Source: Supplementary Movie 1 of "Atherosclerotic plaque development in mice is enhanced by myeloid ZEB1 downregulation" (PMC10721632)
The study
The authors delete Zeb1 in the myeloid cells of mice and ask what ZEB1 does in macrophages in atherosclerosis, including how these cells handle lipid and cholesterol.

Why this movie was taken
It is the control (Zeb1 WT, floxed Zeb1 without Cre) half of a pair; the other movie shows Zeb1-deleted macrophages. Peritoneal macrophages from 6- to 8-week-old male mice were kept without serum for 2 h, incubated with pHrodo Green-LDL (10 µg/mL) for 1 h at 4 °C, washed, and filmed live at 37 °C for 30 min. Green is pHrodo Green-LDL: weak or dark at neutral pH, brighter as pH falls inside vesicles of the endosome-lysosome route. The grey image of the cells appears to be transmitted light (not stated). Single panel, confocal, 63× oil objective. The 61 frames imply about 30 s per frame; no clock or scale bar is printed.

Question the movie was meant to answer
Does the LDL signal in control macrophages change over 30 min, and if so, when and where in the cells?

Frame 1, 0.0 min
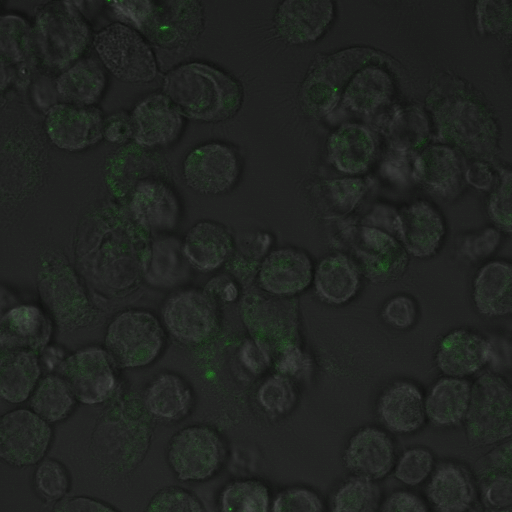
These are mouse peritoneal macrophages, scavenger cells that take in lipoproteins and process their cholesterol. LDL binds LDL receptors and scavenger receptors at the surface and enters by endocytosis. Proton pumps (V-ATPase) then acidify the endosomes as they mature toward lysosomes, where acid lipase frees cholesterol for storage or efflux. Serum starvation probably left receptors less occupied, and the 4 °C step lets LDL bind while nearly stopping internalisation. Warming to 37 °C should therefore release a roughly synchronous wave of uptake. pHrodo reports arrival in acid compartments rather than binding, so brightening would combine delivery and acidification. In these control cells with intact Zeb1, the movie sets the normal pace.

At this moment most bound LDL has probably not reached acid vesicles. Nearly all cells, both rounded and thinly spread, carry only a faint, grainy signal with no continuous bright rim, as expected if surface LDL at neutral pH is almost dark; some of this haze could be autofluorescence. A few cells already hold bright spots or small patches, perhaps early acidified endosomes from uptake before filming, though LDL aggregates are possible. The smallest round cells may be lymphocytes, common in peritoneal washes, so uptake need not be uniform.

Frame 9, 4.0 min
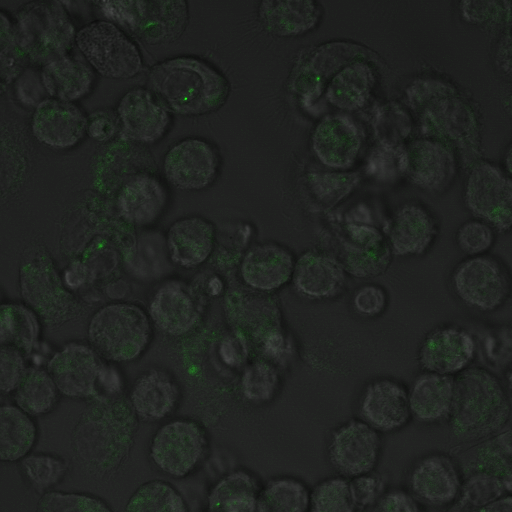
The macrophages still seem to be in the lag between LDL uptake and strong acidification. Most cells keep the same faint, grainy pHrodo signal, with no field-wide rise. In other cells, receptor-bound LDL reaches early endosomes within a few minutes of warming, but these are only mildly acidic, and delivery to late endosomes and lysosomes usually takes longer.

A few cells depart from this. In the oval cell with a ring-like inner outline, a punctum becomes clear by about 2 min, and several bright puncta lie inside that outline by 4 min. A large spread cell also has a brighter spot at the end. These are probably endosomes that have acidified or fused and pooled their LDL, although vesicles entering the thin optical section would look alike. A single rounded cell loses its edge spot, more likely through movement out of focus than de-acidification. Older bright patches persist in other cells, so acid compartments are stable. The cells' shared displacement is field drift, not migration.

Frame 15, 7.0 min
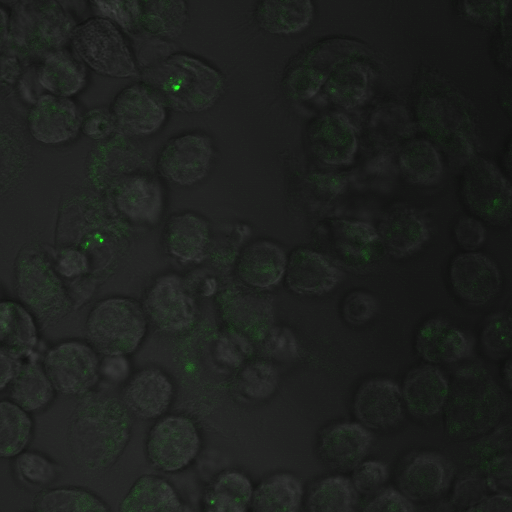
A few macrophages are now probably concentrating LDL in acid endosomes, while most have yet to brighten. In the spread cell at left centre, one main pHrodo-LDL spot is joined by neighbours, leaving a tight group of puncta at 7 min. The oval cell's puncta dim around 5 to 6 min, then return as a brighter cluster. Clustering would fit endosomes moving along microtubules toward the cell centre, where they fuse and acidify further, but the nucleus and microtubules are unlabelled.

The oval cell's dip probably reflects vesicles crossing the thin optical section rather than losing acid. Puncta appearing in a cell at the right edge at 6.5 min may likewise have come into focus, since that cell's outline also changes. In a cell of the right-central group, a diffuse patch narrows into a short streak by 6 min, perhaps a tubular endosome or signal along a fold. The large spread cell at upper centre dims its spot but still shows it at 6.5 min, so that acid compartment is fairly stable; the patch in a cell at the upper edge fades. At 7 min pHrodo and transmitted light dim together, most on the right, so the weaker LDL signal there is probably optical rather than real loss.

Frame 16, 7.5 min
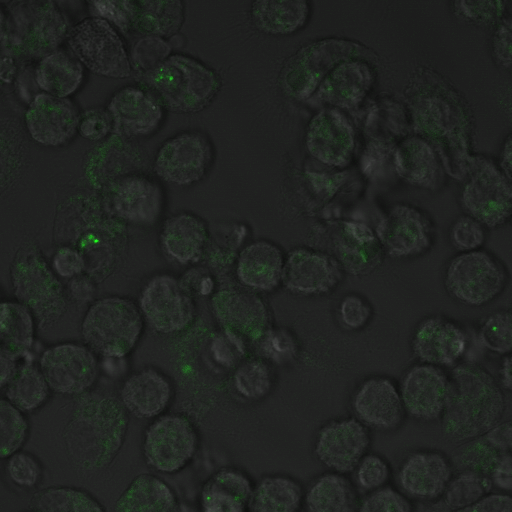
The macrophages show no clear new step in LDL handling over these 30 s. On the right side both the transmitted image and the pHrodo signal return close to their 6.5 min level, so the darkening at 7 min was a brief optical disturbance and not LDL loss. Differences in single puncta between these two moments therefore say little about pH.

The oval cell's bright cluster now appears as several smaller, dimmer pHrodo-LDL puncta. Acid endosomes probably lie at several depths there, and this weakens my suggestion that its cluster reflected gathering and fusion. The spread cell at left centre keeps its tight group of puncta through the same disturbance, so that acid store is better supported. The cell at the right edge keeps one compact punctum while its neighbour fades. In the right-central group, the short streak is distinct again after blurring at 7 min. It could be a tubular endosome, aligned vesicles or signal along a fold where cells overlap. Most cells remain faint and grainy, with no synchronous wave of acidification yet.

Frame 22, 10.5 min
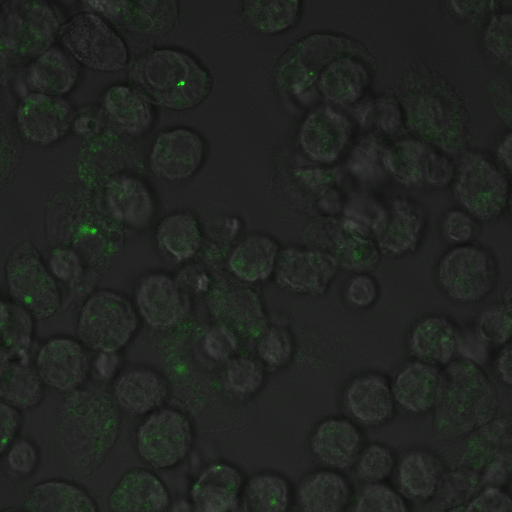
Two macrophages now seem to be gathering LDL into fewer, larger acid compartments, and the wider field is starting to follow, with discrete pHrodo-LDL puncta rising from about 37 at 7.5 min to about 50 by 10 min. In the spread cell at left centre, an arc of small puncta resolves from about 8.5 min into two larger, brighter ones, which hold until 10 min. They sit beside a smooth rounded area, probably the nucleus, where late endosomes and lysosomes usually collect. Fusion with further acidification would explain this, although tight packing below resolution would look similar. The softer, dimmer spots at 10.5 min are probably defocused, as lysosomes rarely lose acid that fast.

The oval cell's scattered puncta likewise give way by 8.5 min to one dominant spot, later a close pair further across the cell. Vesicle transport could do this, but the ring-like outline also sharpens, so different vesicles may have come into focus.

The elongated cell at left gains a spot from 9 min that then holds, and a cell at the lower edge gains another, suggesting uneven maturation or refocusing. The right-central streak lasts until about 9.5 min, some 4 min in all, before shortening to a patch, so a tubule or a fold remains possible.

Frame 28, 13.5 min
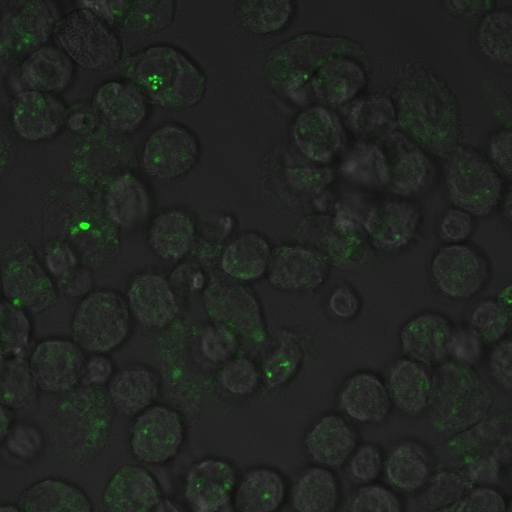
The lag between LDL uptake and strong acidification is now ending across the field: discrete pHrodo-LDL puncta nearly double, from about 45 at 10.5 min to about 85 at 13.5 min, while overall focus stays similar. Cells join over several minutes rather than all at once. Puncta emerge from the grainy haze in several rounded cells, including two that hold a single spot over successive frames and a lower-edge cell with several. Endosome maturation would explain this, although changing focus may add some. The lower-central cell that gains bright spots and short streaks from 12.5 min also changes outline, so it may have moved into the optical section.

In the spread cell at left centre, the acid store returns by 11 min as an arc and becomes one dominant, brighter spot by 12 to 12.5 min, with smaller neighbours visible again at 13 min. That supports defocus at 10.5 min and fits continued LDL accumulation, but not complete fusion.

The oval cell loses its pair at 11 min, regains spots, then shows several separate puncta within the ring-like outline. My suggestion that its LDL was gathering into fewer compartments now looks wrong.

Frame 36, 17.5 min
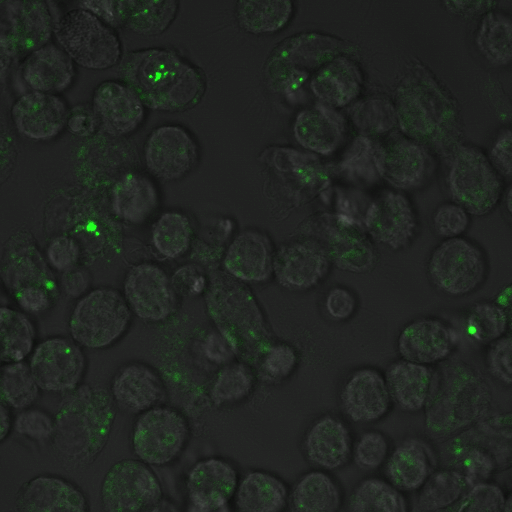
LDL is now building up in acid compartments in most macrophages, rounded as well as spread. By 17.5 min about 38 of 45 sampled cells hold at least one discrete pHrodo-LDL punctum, including 25 of 31 rounded ones. Spread cells hold more each, about three against one or two, perhaps because they take up more LDL or because more of their endosomes lie in the thin section.

In the spread cell at left centre, one dominant spot lasts throughout, while smaller puncta appear and vanish on either side. Late endosomes may be docking there and delivering cargo, but no merger is resolved. The oval cell keeps its cluster in every frame, with more bright puncta from about 16 min that keep rearranging, as continued delivery and acidification would produce. Large spread cells at upper centre and lower right gain several puncta, and the elongated cell at left gains a brighter spot from 16 to 17.5 min. The bright spot near the right edge appears only at 17.5 min and may have come into focus.

Single spots in two rounded cells fade, so I overread maturation in those two; the lower-central cell's streaks vanish as its outline changes, favouring refocusing or movement.

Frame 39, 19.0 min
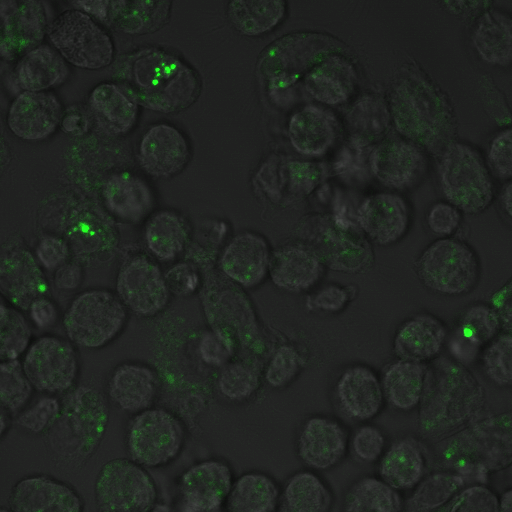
The oval macrophage's acid LDL stores are in rapid motion, and the cell itself now looks like two. Its bright pHrodo-LDL puncta regroup every 30 s, packed together at 18 min and separate by 19 min, when they line up between the ring-like outline and a second smooth rounded area of similar size. Both rounded areas look like nuclei, so the puncta probably belong to the cytoplasm of one cell lying in, on or under another, rather than to a large vacuole; no membrane is labelled. Motor-driven lysosomes or shape change of that cell could move the puncta this fast.

The spread cell at left centre keeps its dominant store, which becomes two-lobed at 18 min, then compact again with a small neighbour beside it, so docking and separation fit better than steady fusion.

Two rounded cells to its right each show a spot lasting from 18.5 min, a hint of later maturation, while one at lower left loses its spot. The right-edge spot persists apart from a softening at 18.5 min, so it is not just a single-frame appearance.

A small, nearly pHrodo-dark cell elongates with irregular ends, perhaps a lymphocyte polarising at 37 °C.

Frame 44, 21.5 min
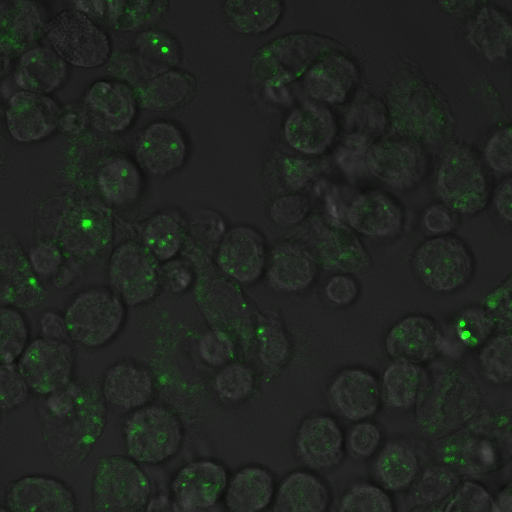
A rounded cell leaves the oval macrophage, carrying bright acid LDL stores with it. The ring-like outline and its pHrodo-LDL cluster bulge outward together from 19.5 min; by 21 to 21.5 min a complete rounded body with its own nucleus-like ring lies outside, and the macrophage left behind keeps its own. They were therefore probably two cells, not one with a vacuole. Inner cells elsewhere can leave a host with both intact (PMC8534218), but here one cell may simply have lain above or below the other. Its bright spots fall to two by 21.5 min, perhaps as the cell turns and others leave the optical section.

Meanwhile more puncta keep appearing in rounded macrophages. One beside the gap in the cell layer gains a second spot by 19.5 min, and both are brighter at 21.5 min; its neighbour below goes stepwise from one spot to about four. Because their outlines change little, continued delivery and acidification explain these gains better than refocusing alone.

The left-centre spread cell's store dims at 20.5 min, then returns as one compact spot, which favours defocus. The right-edge store resolves into several spots as that cell's outline sharpens, so separation is unproven. The small, dark elongated cell rounds up, so any polarisation was brief.

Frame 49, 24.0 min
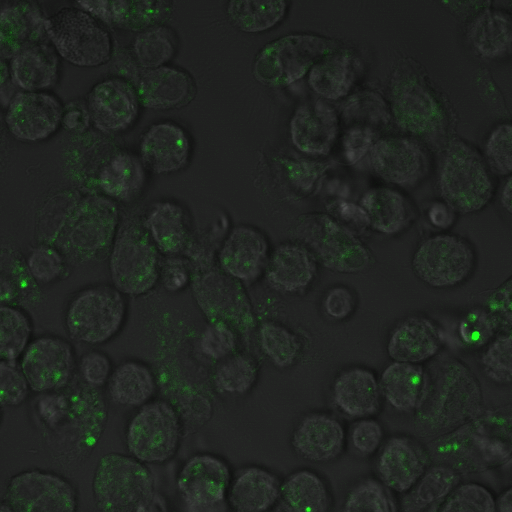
The field's rise in acid LDL now levels off: discrete pHrodo-LDL puncta stay near 150 from 22.5 to 24 min, only slightly above the 139 at 21.5 min. Bound LDL may be largely delivered, with new acidification balanced by LDL lost from view, but the movie cannot separate these. pHrodo-LDL dims and blurs across the field at 22 min and largely returns 30 s later, so a brief focus change explains this better than simultaneous loss of acid.

Some later losses are local. The left-centre spread cell's dominant store survives the dip but is gone from 23 min, leaving fine puncta around a smooth, probably nuclear, area. The rounded cell that left the oval macrophage also loses sight of both its spots. Lysosomes moving vertically out of the section are likeliest; deacidification or exocytosis is possible but unproven.

Meanwhile, a rounded cell at lower right gains a spot that strengthens from 23 to 24 min, consistent with delivery and acidification, although vertical transport could also produce it. The cell beside the gap falls from two spots to one, and its lower neighbour's four become a softer patch as its outline changes, so I was too confident in ruling out refocusing for their earlier gains.

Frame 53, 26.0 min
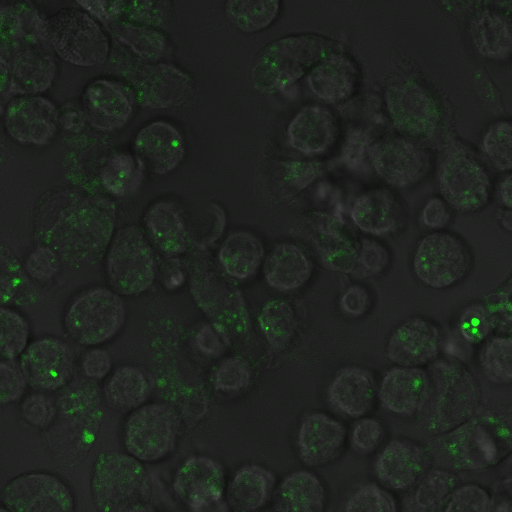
Acid LDL stores are still being moved and regrouped inside individual macrophages, and a few cells gain signal. A rounded cell at lower left replaces soft patches with a bright pHrodo-LDL spot from 24.5 min that lasts to 26 min. One at right centre resolves two puncta by 25.5 min and keeps them. Continued delivery and acidification fit both, though vertical vesicle movement remains possible. In the spread cell at lower right, four puncta lie in a row, perhaps along a microtubule, but scatter within 30 s.

The small right-edge cell changes from one dominant store to three or four round bodies by 25.5 min. Large phagolysosome-like vacuoles rotating or entering focus are likelier than fission, and the compact, refractile cell may be dying.

The cell beside the gap regains its second spot from 24.5 to 25.5 min, then nearly loses it, so its earlier loss need not mean deacidification. The lower-right store I had seen strengthening dims by 26 min, weakening the case for steady accumulation there.

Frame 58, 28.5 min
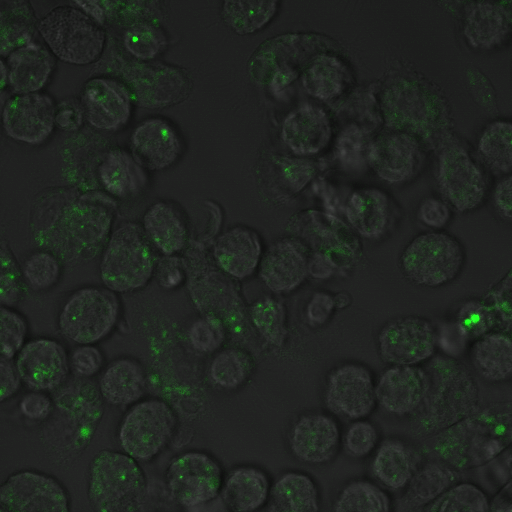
Acid LDL stores are still being rearranged within macrophages while the field's pHrodo signal holds steady. In the rounded cell at lower left, the bright spot I had credited to accumulation loosens stepwise into several smaller puncta by 28.5 min. Dispersal of docked lysosomes, or cell rotation, fits better than growth of one store. The lower-right store is bright at 26.5 min but gone by 27 min, more like movement out of the section than gradual loss of acid. The spread cell below the lower-left one keeps its main store throughout, and the cell beside the gap keeps one spot that shifts around its periphery. The rounded cell at lower right of centre resolves more puncta by 28 min, possibly late maturation.

The rounded cell that left the oval macrophage shows an intense spot at 26.5 min, loses it at 27 min and shows it again from 28 to 28.5 min. An acid store carried in and out of focus is likelier than repeated fast acidification. The right-edge cell's bodies regroup from four to two, without proof of fusion.

The small pHrodo-dark cell alternately elongates and contracts, with a tail-like knob. That suggests amoeboid lymphocyte motility, so I was wrong to treat its polarisation as merely brief.

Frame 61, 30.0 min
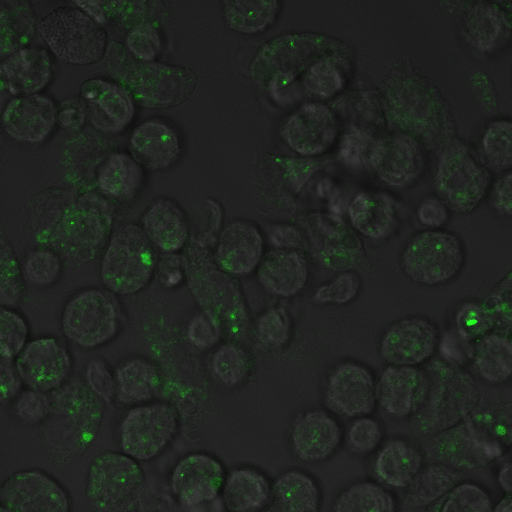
The macrophages end the 30 min with LDL in acid compartments in most cells and the collective rise at a plateau. About 38 of 45 sampled cells now hold at least one discrete pHrodo-LDL punctum and 20 hold three or more, while a grainy haze persists around them. In the oval cell left of centre, small puncta along one edge give way to a larger bright patch by 29.5 min that remains at 30 min. Lysosomes docking there fit this best, perhaps with new delivery; fusion is not resolved.

The rounded cell that left the upper-left oval macrophage holds its intense spot until 29.5 min, then shows none within 30 s, supporting movement through the optical section. The right-edge cell's two bodies turn around each other and one dims, as rotating vacuoles would. The cell below centre loses its puncta as its outline rounds, so deacidification need not be involved.

The small pHrodo-dark cell stretches toward its knob, which then becomes its broad end as the old body narrows. The knob was therefore probably a leading protrusion, not the tail I suggested, strengthening the case for amoeboid lymphocyte motility.

The amount per cell remains uneven in these control cells; ZEB1's role needs the paired movie.

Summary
Macrophages bind LDL at the surface, internalise it, and pass it through endosomes that acidify as they mature into lysosomes. pHrodo-LDL brightens in that acid, so the signal combines delivery with acidification. At 0 min most cells are faint and grainy, with a few spots already present. Through about 7 min the field hardly changes, although an oval cell at upper left and a spread cell at left centre gather bright puncta. Puncta then multiply across rounded and spread cells, fastest from about 10 to 18 min, and level off from about 22 min. Individual stores keep regrouping, dimming and reappearing: the left-centre store is gone from 23 min, while others appear. Vesicle transport probably causes part of this, but changes in focus and cell shape also remove and restore puncta. Brief optical disturbances at 7 and 22 min are not LDL loss. No fusion event is resolved.

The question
Yes, the LDL signal in control macrophages changes. Discrete puncta in the field rise from about 25 (mean of 0 to 4 min) to about 43 (7.5 to 9.5 min), 111 (16 to 17.5 min) and 150 (22.5 to 25 min), then stay near 155. The rise is collective but staggered: most local onsets fall between 6 and 18 min. Among 45 sampled cells, about 13 hold a punctum at 0 min, 19 at 10.5 min and 38 at both 17.5 and 30 min; those with three or more go from 1 at 0 min to 20 at 30 min. Signal concentrates in puncta inside the cells, and no bright surface rim forms. This fits delivery to late endosomes or lysosomes, although no compartment marker confirms it. One optical section, clipped bright spots and moving cells prevent a firm rate per cell. The same count in the paired Zeb1-deleted movie keeps climbing after 22 min, to nearly 290, but one field per genotype, not matched for cell number, cannot establish ZEB1's role.

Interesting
1. A rounded cell with its own nucleus-like ring and bright LDL stores leaves the oval cell at upper left between 19.5 and 21.5 min, and both remain intact to 30 min. It may have been inside that macrophage, as in emperipolesis, where an inner cell can escape unharmed (PMC8534218), or only above or below it. Confident that there are two cells, low confidence that one was inside; use a membrane dye and z-stacks.

2. A coarsely granular cell at upper left stays almost pHrodo-dark from 0 to 30 min. It may be a peritoneal mast cell that takes up little LDL. Moderately confident; stain for KIT and FcεRI or with toluidine blue.

3. A small, pHrodo-dark cell right of centre is round at 24 min but has a broad protrusion at 30 min, after earlier stretching and contraction. It could be a motile lymphocyte; B-1 cells are common in the mouse peritoneal cavity (PMC4437037). Moderately confident; label CD19, CD3 and F4/80 during live imaging.

4. The small right-edge cell keeps a very bright acid store from 17.5 to 30 min, within bodies that separate and turn around each other. It may be a dying cell with large phagolysosomes, or a macrophage unusually rich in LDL. Low confidence; image z-stacks with LAMP1, a viability dye and annexin V, and compare unlabelled cells for autofluorescence.

